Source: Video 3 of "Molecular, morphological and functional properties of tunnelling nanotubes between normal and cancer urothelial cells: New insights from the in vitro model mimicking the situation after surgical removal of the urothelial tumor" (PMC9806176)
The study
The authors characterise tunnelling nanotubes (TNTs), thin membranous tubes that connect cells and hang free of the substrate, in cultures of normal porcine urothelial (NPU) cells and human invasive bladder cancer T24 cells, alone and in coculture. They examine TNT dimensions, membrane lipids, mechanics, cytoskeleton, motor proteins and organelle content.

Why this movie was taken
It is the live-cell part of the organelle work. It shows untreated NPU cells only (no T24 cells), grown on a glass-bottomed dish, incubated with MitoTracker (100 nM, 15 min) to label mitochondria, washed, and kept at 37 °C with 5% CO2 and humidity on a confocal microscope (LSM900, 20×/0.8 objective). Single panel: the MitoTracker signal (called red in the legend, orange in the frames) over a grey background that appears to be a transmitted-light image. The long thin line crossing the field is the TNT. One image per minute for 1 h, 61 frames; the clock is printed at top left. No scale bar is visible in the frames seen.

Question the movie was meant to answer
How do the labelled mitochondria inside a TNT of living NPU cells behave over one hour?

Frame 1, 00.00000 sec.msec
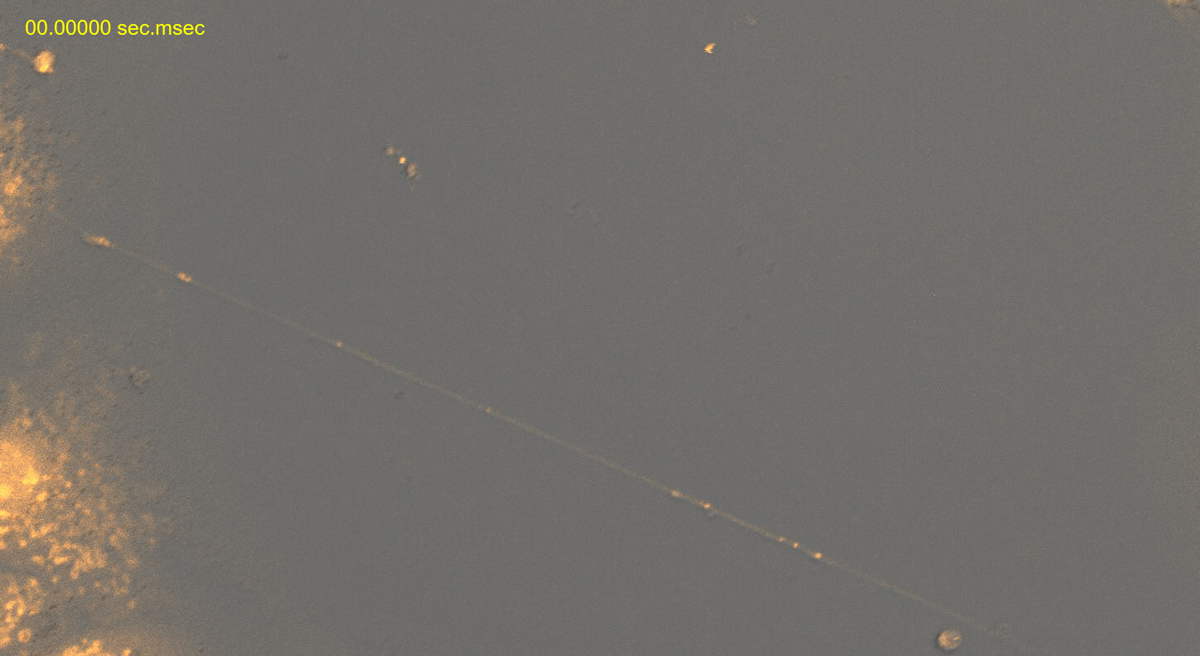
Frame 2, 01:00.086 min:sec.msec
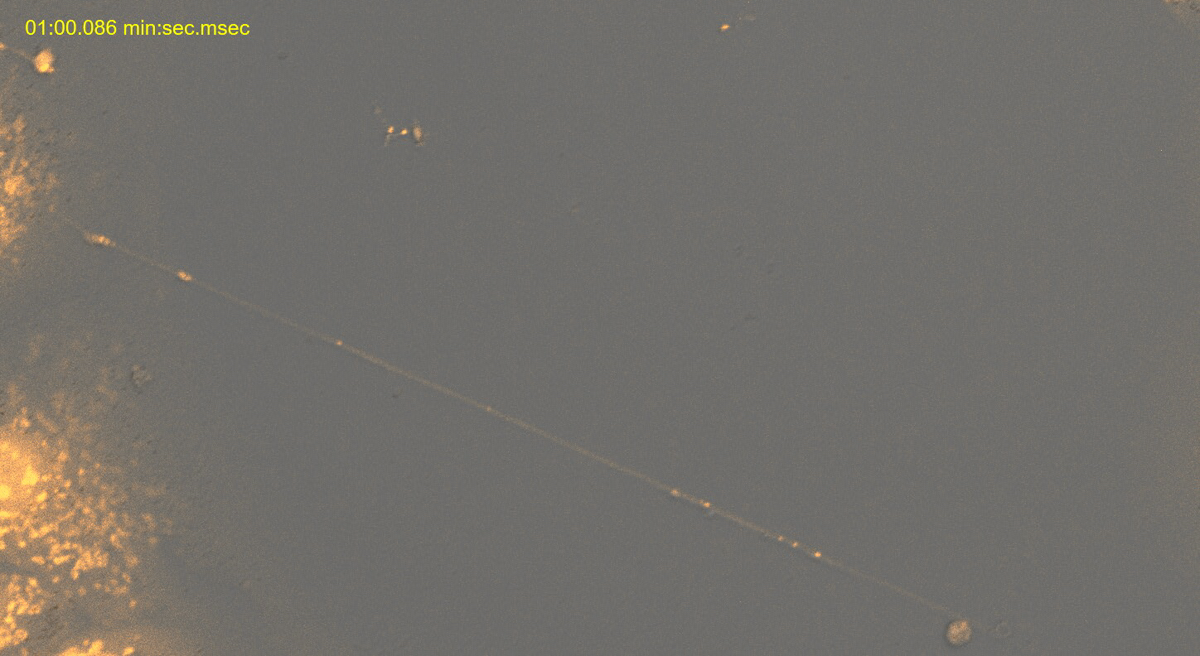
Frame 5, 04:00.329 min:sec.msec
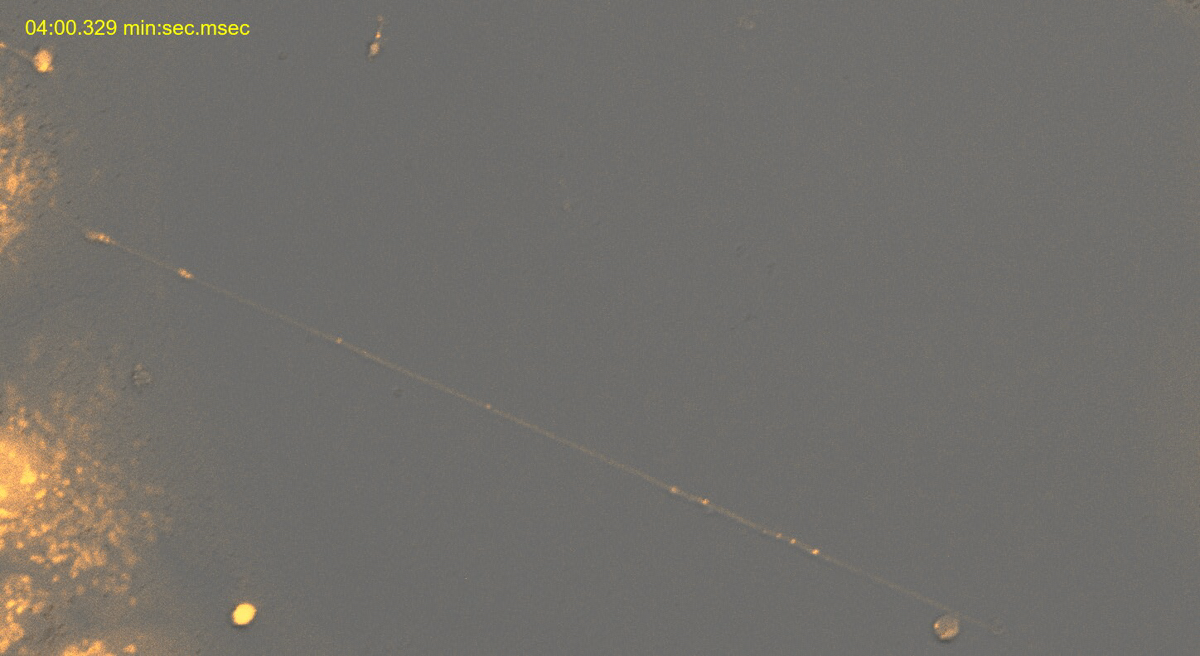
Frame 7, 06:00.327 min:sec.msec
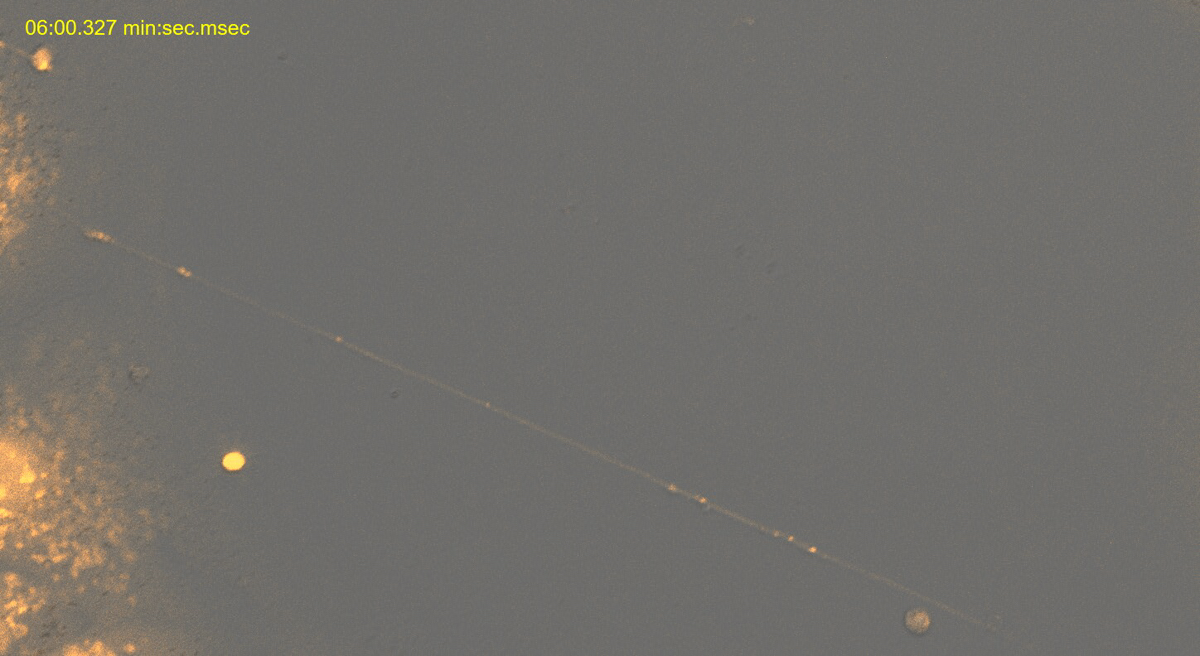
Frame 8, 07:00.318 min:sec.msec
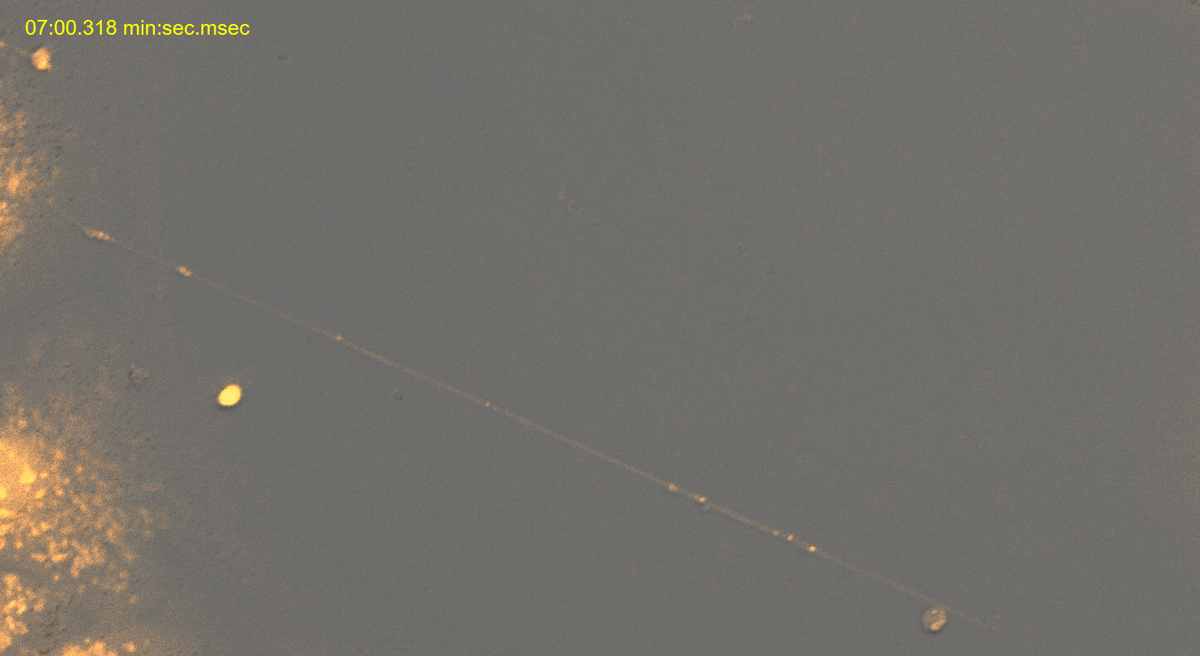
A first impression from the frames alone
The rounded body shuttles roughly parallel to the tube and follows its sideways shift, as if tethered to it or guided by it. Seen: by eye on the contact sheets, the body moves inward by about 6% of the field width from the start to about minute 27, jumps back within about three minutes, then wavers outward to near its starting distance. Its path is close to the tube's axis plus the tube's own sideways shift, and it stays within a few body widths of the tube. It visibly turns and changes outline. Other loose stained bodies cross the field and leave within minutes, so this one does not behave as freely suspended. My notes called it loose drift, then a slack tether, and did not test its path against the tube axis. Inference: it could be a detached cell or large vesicle linked by a short membrane thread that slides along the tube, or one in weak rolling contact with it. Cargo riding outside a nanotube would differ from the mitochondria inside. Chance wandering near the dish remains possible.

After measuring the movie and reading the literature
Rounded body slides beside a nanotube, then parks
In one movie, a single stained body about 4 micrometres wide stayed on one side of a cell-to-cell nanotube for 43 minutes while wandering up to 16 micrometres along it, and then stopped while the nanotube kept shifting; what held it there is not known.

Attachment could not be tested: there is no height information, membrane dye or flow measurement at the body's own level. This is one body beside one nanotube in one movie.

The first reader noticed a round, MitoTracker-stained body moving beside the distal part of a urothelial nanotube and suggested a tether or guide. I fitted the tube in every frame and split the motion into along-tube and perpendicular parts.

The observation holds. In frames 1-43 the body wandered 100 px, about 16 um, along the tube: inward to frame 29, back about 51 px in two minutes, then irregularly outward. It stayed on one side in 61 of 61 frames. Its perpendicular distance was 12.4-29 px, the minimum equal to its radius, though it was close to grazing the tube in only 6 of 43 frames. Perpendicular spread is flat over eight minutes while along-tube spread grows sixfold. Its sideways drift, -0.39 ± 0.05 px/min, agrees with the tube's -0.43 in both halves. However, an independent straight drift fits equally well, so following is consistent but not proven.

From frame 44 the body stops while the tube continues, and its pattern stops tumbling. Its contrast also falls, so its height or focus changed too. Sticking to the glass is an inference.

The mechanism is open. Without any restoring influence, simulated bodies almost never stay so close. A generic spring reproduces the sideways confinement, but any soft confinement would. I first favoured a slow current pressing the body against the tube as a fence, because other loose bodies drift that way. That steady version fails: it gives the fast return in at most 0.45% of runs and rarely the later outward position. Against a tether, no thread is visible, the body never swings over the axis, and no tube bend is detected nearby. I give 40% to a soft link or sliding contact, 30% to a fence with a varying current and 30% to coincidence near the dish.

It is not carried by the tube's contents: the distal mitochondrion kept moving inward while the body moved 71 px outward.

Figure 9 shows the body, unmarked, at all time points; the text does not discuss it. Figures 4 and 7 and the supplements do not explain it. Large vesicles running both ways outside neurites are known, as are virions said to surf on nanotubes. What remains is a single untested case. Z-stacks with a membrane dye, faster frames and tracer beads would decide it.

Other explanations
1. Fence in a current (30%). For: loose bodies drift up the image, toward the tube from the body's side (frames 1-12; a faint ring in frames 23-32); closest approach equals one radius. A steady push of 9-15 px/min with D = 45-60 gives the observed perpendicular range in 5-70% of runs or less.
Against, and serious: the same steady current fails along the tube. The 51-px return in frames 29-31 occurs in at most 0.45% of runs at any setting, and the body's net position at frame 43 in at most 9%, and under 2% for pushes of 9 or more. The ring kept one course through the return. Only a current that varies near the body would survive, and that was not measured.

2. Coincidence: hindered wandering near the dish (30%). For: n = 1; a free straight drift fits as well as following; it later fixed in the lab frame; wall drag slows motion. Against: matching drift rate in both halves, and flat perpendicular MSD, which free wandering does not give.

3. Carried by the tube's contents (under 5%). The distal mitochondrion moved -22, -7, -22 px in frames 1-29, 29-43, 43-61; the body moved -91, +71, +10. Their r of 0.96 in frames 2-29 is a shared trend of different size.

4. Stage drift or spliced frames: not supported. A focus change contributes to the late loss of contrast but does not explain the loss of displacement.

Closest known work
Nearest opened paper: PMC8275823 (passages). Large astrocyte vesicles move along the outside of neurites: 29 of 84 truly bidirectional, with stops and radial motion, mean 0.126 um/s, by receptor binding or their own actin. Same: external body, both directions, along a thin process. Differs: neurites rather than a nanotube, proven contact and tested mechanism; here a variable gap and no perturbation.

PMC8236699 (passages): review; virions can dock and surf outside TNTs. Same: external cargo on TNTs. Differs: virions rather than a 4-um body.

PMC13410376 (passages): read only for its reference title, Onfelt et al. 2006, on surfing of bacteria on macrophage nanotubes; that paper was not opened.

PMC6334941 (abstract only): theory of solid particles inside membrane tubes.

Left as new: one large stained body beside one urothelial nanotube, confined sideways, mobile lengthwise, then arrested. I found no report of it in ten or fewer searches of open papers, which is a limited search.

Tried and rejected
Steady-flow fence, my first preference: rejected in its simple form because it fails the along-tube return and end position. Flow reversal as cause of the return: not supported by the ring, which is defocused and so at another height. Frame-by-frame coupling: none, weak test. Co-transport with mitochondria: rejected. Visible thread: none in orange; the grey gap test is invalid because body shading contaminates its mirror region. Tube bending under the body: unmeasurable because of glow; offsets farther away are small and inconsistent, -0.23 to +0.19 px. Stage drift: not supported.

